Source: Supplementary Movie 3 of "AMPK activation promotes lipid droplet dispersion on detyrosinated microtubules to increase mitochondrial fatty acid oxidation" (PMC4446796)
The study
The authors load cultured cells (Vero fibroblasts unless specified) with oleic acid for 24 h so that they store lipid droplets, then remove the fatty acid, with or without glucose, and test how nutrient state affects the droplets, mitochondria and microtubules.

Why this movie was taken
It gives live confocal examples of lipid droplets and mitochondria filmed together. Live cells were stained with Nile red (lipid droplets) and MitoTracker Deep Red (mitochondria). Colours are not stated for this movie; from their shapes, green is probably droplets and red mitochondria, although a still figure in the paper uses the opposite colours. Four cropped, unlabelled fields appear side by side. The cells were probably in medium without glucose or added fatty acid, but this is not stated for each field. Single confocal sections; the methods give 0.74 s intervals for 1 min films and 41.3 s for 2 h films, without saying which applies here. No clock or scale bar is visible in the frames seen.

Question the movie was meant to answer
How do lipid droplets and mitochondria behave relative to each other over time?

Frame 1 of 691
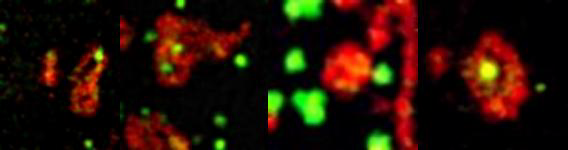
These cells have stored oleic acid as triacylglycerol in lipid droplets, neutral-lipid cores wrapped in a phospholipid monolayer. In other work, when glucose and external fat run short, lipases free fatty acids from the droplets and mitochondria oxidise them for ATP. Free fatty acids are toxic if they build up, so close contact between the two organelles could make the transfer safer and faster. Motors carry both organelles along microtubules, and the movie can test whether droplets meet mitochondria briefly, stay docked or move with them.

Stores clearly remain: Nile red marks compact droplets, some in lobed groups that are probably several droplets pressed together. MitoTracker, assigned here by shape, marks mostly short or rounded mitochondrial bodies, some perhaps clusters, beside one long tubule. Droplets already occupy different positions: several lie free, one abuts a rounded mitochondrion (close-up), and another sits within the outline of a mitochondrial body that surrounds it in this section. The mixed signal at the close-up contact and in patches on the mitochondrion could be weak Nile red staining of membranes, channel bleed-through or droplets just above or below, so it does not show lipid transfer. A single frame cannot tell lasting attachment from chance proximity; shared movement over time would.

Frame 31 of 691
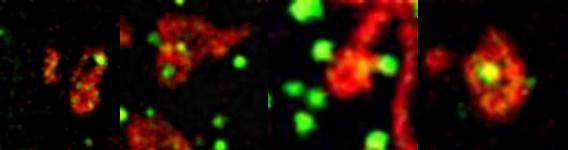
A droplet group is coming apart while other droplets stay with mitochondria, so the two organelles can meet without all droplets binding equally. In the third field, the lobed group stretches out an arm and then resolves into three separate droplets, which supports the earlier guess that several droplets were pressed together. Motors pulling along microtubules could disperse them, but loose drift or movement through the section is also possible. Spreading would expose more droplet surface to lipases and mitochondria.

A lone droplet nearby quickly reaches the rounded mitochondrion, overlaps its edge, then shifts along it and ends at the margin. The droplet on the opposite side touches for most of the interval, parts across a clear gap around frame 23 and soon touches again. Return to the same place as the mitochondrion changes shape is compatible with a loose tether, but neighbours jostling in a crowded spot could do the same. The mitochondrion now looks continuous with a tubule, either by fusion or because the link came into focus.

In the other fields, droplets at or within mitochondrial outlines hold their places, and a small droplet draws closer to the enclosing body in the fourth.

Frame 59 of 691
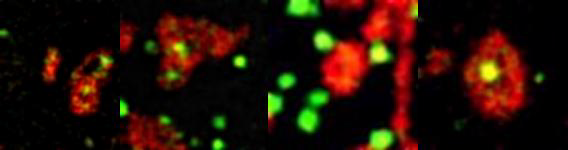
The rounded mitochondrion in the third field is straining its link to the tubule, and its two neighbouring droplets respond differently. The link holds firmly for most of the interval, then thins and dims from about frame 51: the body rounds up while the tubule's end pulls back and thickens beside the long mitochondrion. A weak bridge still remains at the end, so this is a constriction rather than a finished break. It could be an early step in fission, but a bridge slipping out of the section would look similar. In other cells, Drp1 constricts mitochondria at such sites; it is not labelled here.

Both droplets stay close as the link thins. One keeps to the body's margin, while the other moves into the angle between body and tubule and briefly lies nearer the tubule's end. A droplet in that position can neighbour two mitochondrial partners at once. Nearby free droplets approach each other and part again without visibly merging.

In the fourth field, the small droplet touching the large mitochondrial body moves off, so that contact was brief, while the droplet within the body's outline stays. Such mixed behaviour suggests that contacts differ in strength.

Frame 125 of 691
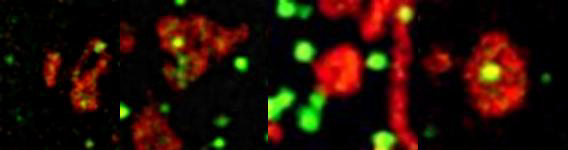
The rounded mitochondrion in the third field loses its link to the tubule early, at about frames 63 to 67, which fits fission after the earlier constriction or a bridge leaving the section. It then gains and loses droplets repeatedly, which points to weak, renewable contacts rather than permanent docking. One member of the lower droplet pair reaches its margin, overlaps it, draws back, then touches again at a small mitochondrial point while staying linked to its partner. The upper droplet loosens in the same period: it touches intermittently and ends across a clear gap. Tethers that bind and release could produce this, as could jostling by motors or small shifts in focus. The droplet on the tubule side stays near the rounded body while the retracted tubule end moves off, so it keeps company with the body. Two other droplets come together and remain paired as a lobed body, adhering rather than visibly fusing.

In the second field, a droplet waiting at the mitochondrial margin slides inward quickly, into the narrowing between the main body and a lobe, and ends beside the droplet already there. It could be entering a cleft or crossing the mitochondrion's face.

In the fourth field, the droplet within the mitochondrial outline keeps its place, while its small neighbour stays apart.

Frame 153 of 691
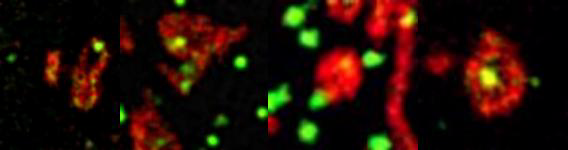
The rounded mitochondrion in the third field now keeps one droplet more firmly than that droplet keeps its own partner. The lower pair splits early: the smaller droplet stays at the mitochondrial margin and ends in broader contact, while its partner remains apart. This strengthens the case for a real, if renewable, attachment, and suggests that the pair was only adhering. The upper droplet does the opposite. It moves along to the mitochondrion's shoulder, comes very close, then shifts quickly away to sit beside another droplet. A microtubule motor could drive that turn, but no track is visible. The droplet on the tubule side stays close and finishes against the upper margin.

In the fourth field, a darker rim now partly separates the enclosed droplet from the mitochondrial signal, which favours a droplet sitting in a mitochondrial hollow, while its small neighbour returns close to the outer edge. In the second, the mitochondrial lobe holding droplets thins at its neck, through remodelling or a change in section.

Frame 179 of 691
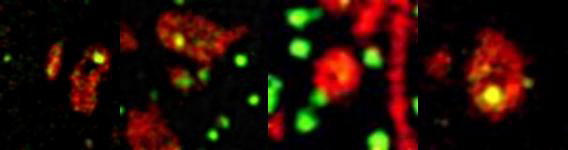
The enclosed droplet in the fourth field is held but not fixed. It stays near the centre at first, then shifts in small steps to the lower part of the mitochondrial body without leaving its outline. It probably slides within a hollow, or over the mitochondrion's face just above or below this section. Its rim is less distinct now, so the hollow remains uncertain. The small neighbour ends at the outer edge.

In the second field, the neck between the main mitochondrion and its droplet-bearing lobe dims further and a gap opens beside it late in the interval. One of the two droplets lies at this neck from the start and ends in the opening, with only a faint mitochondrial strand beside it. Fission fits, though the rest of the bridge may have left the section, and nothing shows whether the droplet helps the neck part or merely sits where the mitochondrion is thin. The other droplet remains with the small piece, so local association outlasts the apparent split.

In the third field, the lower droplet keeps its mitochondrial contact while its former partner touches it again. The upper droplet stays detached.

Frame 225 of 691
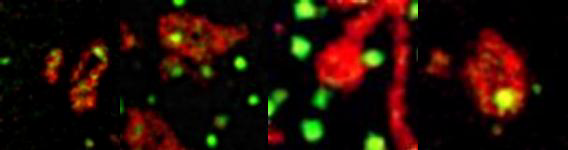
The rounded mitochondrion in the third field rejoins the mitochondrial network while its droplet contacts change sides. A gap separates it from the neighbouring mitochondrial mass for most of the interval. Then a stalk reaches it quickly, and the body draws into a cone that looks continuous with the stalk. This fits fusion after the earlier split, probably through mitofusins and OPA1, but contact without fusion or a bridge returning to focus could look the same; no mixing of contents is shown.

The lower droplet separates from its partner, flattens along the mitochondrial margin, then ends barely touching or just off it. The tubule-side droplet moves in and overlaps the opposite edge as the link forms. Neither contact is permanent, even though the mitochondrion keeps droplet neighbours throughout.

In the second field, the droplet-bearing piece comes back against the main mitochondrion, which weakens my earlier reading of fission there. In the fourth, the enclosed droplet shifts sideways but stays within the outline, while its small neighbour leaves the edge.

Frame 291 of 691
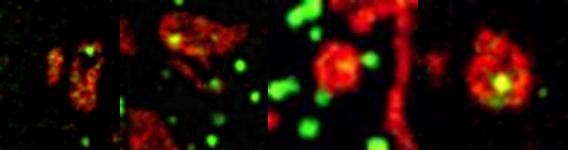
The rounded mitochondrion in the third field disconnects from the network a second time, so its links look temporary and repeatable. The stalk persists for most of the interval, thins, then gives way quickly; its remnant draws back and the body rounds up. This fits transient fusion followed by fission, or brief contact without fusion, though a bridge leaving the section remains possible. The lower and tubule-side droplets stay at or very near its margin through the break, so their attachment does not depend on the network link. The upper droplet approaches slowly and touches just as the link is lost, then leaves quickly, probably joining the lobed group above.

In the second field, the droplet-bearing lobe remodels into a slim tubule with one droplet at its tip, while another droplet is left apart. This revives the fission reading that I had weakened.

In the fourth field, the enclosed droplet moves back toward the centre, again mobile but retained, and a dimmer droplet now overlaps the body's lower part.

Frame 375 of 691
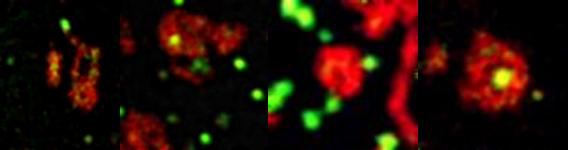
A droplet leaves the ring-shaped mitochondrion in the first field, and mitochondrial membrane appears to follow it. The droplet sits in the ring's upper end for most of the interval, then moves outward quickly at about frames 347 to 361. A thin MitoTracker-positive thread extends from the ring toward it, and the opening left at that end largely closes again. A tether could let the moving droplet draw out membrane, or motors could pull thread and droplet along one microtubule; in other cells, the kinesin KIF5B extends and retracts thin mitochondrial tubules (PMC7478960). The ring also pushes out a short horn at its other shoulder, with no droplet at the tip, and draws it back, so this mitochondrion can protrude without a droplet leading.

In the second field, the slim tubule curves back toward the main mitochondrion while its droplet shifts from the tip into the space between them, so the association survives remodelling.

The rounded mitochondrion in the third field stays disconnected. Its tubule-side droplet keeps close contact as the long tubule bends away, and the lower droplet again bridges mitochondrion and partner. A small, dim droplet comes down from the lobed group and touches the upper shoulder repeatedly but briefly. In the fourth field, the enclosed droplet remains central.

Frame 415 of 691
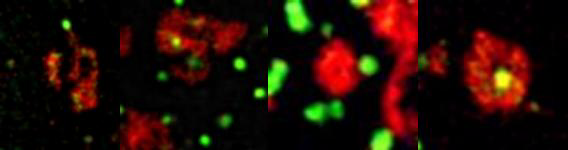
The rounded mitochondrion in the third field exchanges one droplet contact for none while briefly losing and regaining another, so its attachments renew at different rates. The lower droplet stays at or near its margin for most of the interval, then lets go quickly and ends pressed against its former partner, adhering rather than visibly fusing. The tubule-side droplet drifts off, leaving a clear gap, then returns to the same side of the rounded body instead of crossing to the long tubule. A slack tether could bring it back, though a chance return or a small focus shift is also possible. The small, dim droplet that came from the lobed group touches the upper end briefly, then withdraws.

In the first field, the MitoTracker-positive thread and the droplet at its outer end persist together, although a narrow dark gap often separates them. Their lasting alignment makes chance less likely, but tether and shared track remain indistinguishable. In the second, the droplet stays between the main mitochondrion and the curved piece as that piece becomes more compact. The enclosed droplet in the fourth remains within its mitochondrial outline.

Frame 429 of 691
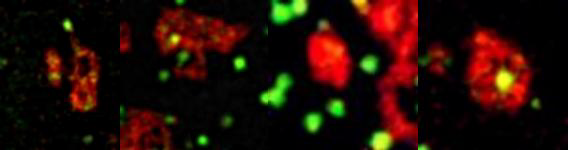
The rounded mitochondrion in the third field swaps neighbours as it moves, with no sign that it tows its droplets. It lengthens and shifts away from the long tubule, while the tubule-side droplet hardly moves: they stay in contact or nearly so through most of the interval, then a clear gap opens. A tether may have released, or the droplet may be held by something else, such as a microtubule or the ER. At the opposite end a small, dim droplet touches the mitochondrion's tip, detaches quickly, then touches again. Its dimness suggests it lies partly out of section, so some of this could be a focus shift.

The lower droplet pair stretches and separates again, further evidence that they were adhering without fusing.

In the second field, the curved piece now looks joined to the main mitochondrion by a short stalk, and its droplet moves up into the gap between them; refusion or a bridge entering focus would both fit. The thread-linked droplet in the first field and the enclosed droplet in the fourth persist, so these associations outlast the marginal contacts.

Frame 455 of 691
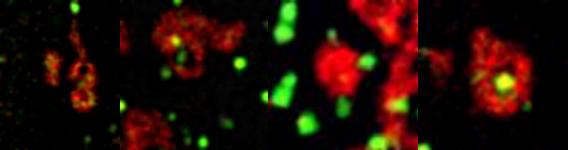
The ring-shaped mitochondrion in the first field lengthens its thread as the droplet moves away, strengthening the idea of mechanical coupling. After little movement at first, the droplet runs outward quickly, then slows. The thread follows while the ring narrows into two smaller loops, so stretching may be redistributing membrane. The thread's outermost part is faint beside the droplet, leaving a thin tether or a shared motor-driven track equally possible.

In the second field, the curved piece closes into a loop continuous with the main mitochondrion, enclosing a droplet while another stays outside. This could be how droplets come to lie within mitochondrial outlines, although one section cannot show full enclosure.

The rounded mitochondrion in the third field regains both contacts: the droplet parted from the lower pair reattaches early and stays near or touching, whereas the tubule-side droplet touches, separates and touches again. Another droplet moves onto the long tubule. The enclosed droplet in the fourth field persists.

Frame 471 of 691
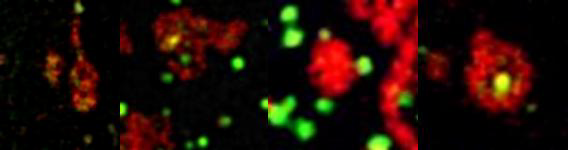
The lower droplet in the third field gives up the contact it had just regained, while the tubule-side droplet stays touching or nearly so. The lower one separates early and then hovers just off the mitochondrial margin. It does not drift far, so a loose tether or local crowding probably keeps it near. The droplet at the long tubule overlaps it for much of the interval, then slips back to the tubule's far side, so that contact shifts rather than locks. Among the free droplets, a small one swings around its larger partner without merging, further evidence that neighbours adhere more readily than they coalesce.

In the first field, the droplet's outward run carries it to the edge of the crop and partly out of view, before it edges back at the end. The thread stays extended toward it throughout instead of recoiling. Something, perhaps the droplet or a microtubule, still holds it out.

In the second field, the loop no longer closes clearly around its droplet, so the enclosure I described was temporary or depended on the section. The fourth field's enclosed droplet is still retained.

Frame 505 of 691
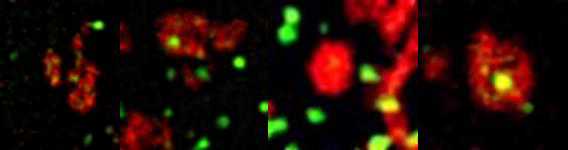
The ring-shaped mitochondrion in the first field follows its droplet through a turn, the strongest sign so far that the two are mechanically coupled. The droplet swings sideways early and then holds its new position, while the straight thread bends into a hook that still reaches it. A tether would explain this, though both could be following the same curved microtubule.

In the third field, the tubule-side droplet leaves the rounded mitochondrion about halfway through and ends beside the long tubule. The droplet on the tubule crosses back toward the rounded body and overlaps a short mitochondrial side branch. The lower droplet touches the rounded mitochondrion briefly at the start, then joins a chain of free droplets and later parts from them too. The small, dim droplet sits at the upper shoulder for much of the interval before a gap opens. All these marginal contacts have lapsed by the end, so none is permanent.

In the second field, the loop shrinks to a separate piece flanked by two droplets, through fission or movement out of section. In the fourth, the small neighbour returns to the edge while the enclosed droplet stays.

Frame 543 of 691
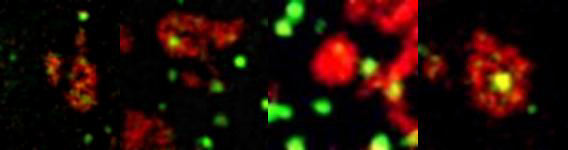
The ring-shaped mitochondrion in the first field realigns with its droplet a second time, which further supports coupling. Droplet and hook hold still for most of the interval; then the droplet swings back quickly and the hook straightens to point at it. A dark gap now lies between them, so any tether is unseen or the link has let go. A shared microtubule shifting sideways could also move both.

The main mitochondrion in the second field seems to send a faint strand toward a droplet as that droplet leaves the small piece. This resembles the first field's thread, but is too dim to call a pulled-out tubule.

In the third field, the tubule-side droplet returns early to the rounded mitochondrion, touches or nearly touches it, and ends between it and the tubule's side branch. Its departure was therefore temporary, and it probably shuttles between two partners. The lower droplet stays detached.

The enclosed droplet in the fourth persists while its small neighbour moves off.

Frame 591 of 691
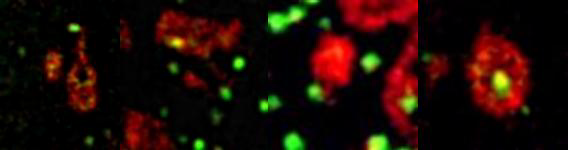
A droplet in the second field now sits at the end of a mitochondrial strand, the arrangement already seen in the first field. The strand from the main mitochondrion persists through the interval, thin and dim but continuous in many frames, and reaches to the droplet that left the small piece. Membrane drawn out by the droplet, or both following one microtubule, would fit; a tubule entering the section is also possible. The small piece beside it looks disconnected.

In the first field, the droplet steps sideways and back toward the ring, and the thread shortens with it. The dark gap at the thread's tip narrows and reopens before the thread again nearly reaches the droplet, so the link has not clearly let go.

In the third field, the tubule-side droplet first lies against the long tubule's side branch; then the branch draws back and the droplet stays beside the rounded mitochondrion, ending across small gaps. Mitochondrial remodelling can therefore end a contact without the droplet travelling, although the branch may have left the section. The lower droplet moves early to the rounded mitochondrion and stays at or near its margin. The droplet on the long tubule slides along it without leaving.

The enclosed droplet in the fourth field persists, and its small neighbour returns to the edge.

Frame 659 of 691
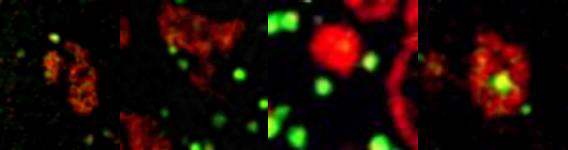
The thread in the first field leans after its droplet again. The droplet drifts sideways to the end of the neighbouring rod-shaped mitochondrion, and the thread tilts, thickens and finally arches over to meet it near frame 655, leaving only a small gap at the end. Its reach changes little overall, so it is redirected rather than withdrawn. A tether or one shifting microtubule could guide both.

In the second field, droplet and strand part company. The droplet at the strand's end moves off from about frame 605, and the strand then shortens and thickens into a stalk that appears to meet the small piece by about 649. Relaxation of stretched membrane would fit, followed by fusion or simple contact, though the strand could be leaving the section. Another droplet slides from within the main body's outline to its margin.

In the third field, the lower droplet leaves the rounded mitochondrion, travels well away, then runs back and nearly touches it as the body bulges toward it; the body rounds up and they separate again. A motor reversing on a microtubule could produce that excursion, but no track is visible. The tubule-side droplet regains contact and largely keeps it. The enclosed droplet in the fourth field persists.

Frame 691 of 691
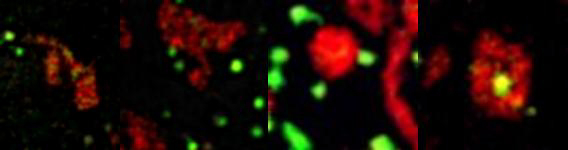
The thread in the first field lengthens again along its droplet's path, so the two move together over their longest shared run. The arched arm reaches the droplet, then extends as the droplet travels outward past the neighbouring rod-shaped mitochondrion, while the mitochondrial body at its base narrows, probably as membrane is drawn into the thread. The droplet pulls ahead late, leaving a gap, so an unseen tether and a shared motor track both remain possible.

In the third field, the lobed group reorganises into a chain whose small end droplet touches the rounded mitochondrion's shoulder for much of the interval, then withdraws. The tubule-side droplet stays touching or nearly so; the lower one touches briefly, then mostly hangs back. A mitochondrial mass from the network also comes right up to the rounded body and draws away, without a lasting link. In the second, the small piece keeps its stalk, and the fourth's enclosed droplet persists.

Across the movie, droplets show retained, coupled and fleeting associations with mitochondria. That would suit adjustable fatty-acid supply, but no lipid transfer is shown.

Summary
Lipid droplets store fatty acids as triacylglycerol. In other work, starved cells release these fatty acids and mitochondria oxidise them, with faster transfer to mitochondria that touch droplets (PMC7902631). No clock is shown; two companion films run at about 0.5 and 0.75 s per frame, but the interval here is unknown, so times are frame numbers.

Three kinds of association appeared. In the fourth field, one droplet stayed within a mitochondrial outline from frame 1 to 691, shifting but never leaving. In the first, a droplet left a ring-shaped mitochondrion at about 347–361 and a MitoTracker-positive thread followed it, lengthening by 455, bending by 505, arching sideways by 655 and extending again by 691. The second field showed a fainter version: a strand reached to a droplet from about 529 to 601, then the droplet left and the strand shortened. In the third, droplets repeatedly touched and left a rounded mitochondrion, which appeared to separate from its network at 63–67, rejoin at 211–221 and separate again at 267–275. The second field's droplet-bearing piece also seemed to separate and reconnect, probably by fission and fusion, though single sections cannot exclude bridges leaving focus. Droplet groups separated and re-formed without clear fusion.

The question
Droplets and mitochondria keep changing partners, but some associations last. The retained droplet (1–691) and the first field's thread (about 353–691) show lasting or coordinated behaviour. The third field shows marginal contacts that form and lapse: the lower droplet is firmly at the margin at 153, released by 415, and runs away and back at 607–633; the tubule-side droplet leaves by 505 and later returns. Mitochondrial remodelling ends some contacts too.

The movie answers partly. It describes relative motion well, but four selected crops give no frequencies. True contacts span 10–30 nm (PMC7902631), below confocal resolution, so touching here means close proximity. Without a control, tether marker or lipid tracer, neither nutrient dependence nor fatty-acid transfer is shown.

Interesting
1. The threads could be mitochondrial membrane pulled by moving droplets, or thread and droplet could follow one microtubule. Coordinated motion is fairly certain in the first field, a tether is not: gaps often separate thread from droplet, the ring briefly grew a horn with no droplet, and kinesin KIF5B alone can drive such tubules elsewhere (PMC7478960). Label microtubules and candidate tethers such as VPS13D (PMC7902631), then sever the thread with a laser or deplete KIF5B and watch for recoil.

2. The fourth field's retained droplet may sit in a mitochondrial hollow, which would enlarge the exchange surface. Retention is clear; enclosure is uncertain, because the droplet could lie just above or below. Fast volumetric super-resolution imaging or correlative electron tomography would decide, and a fluorescent fatty-acid pulse-chase would test transfer.

3. The rounded mitochondrion kept droplets at or near its margin through both apparent separations (63–67 and 267–275), so contact may not depend on network connection. In the second field a droplet slid into the thinning neck (103–117) before the lobe seemed to part (by 179); one example cannot show cause. I am moderately confident of the droplet behaviour, less so of fission. Matrix photoactivation would test continuity; blocking Drp1 or mitofusins while measuring contact lifetimes would test dependence.

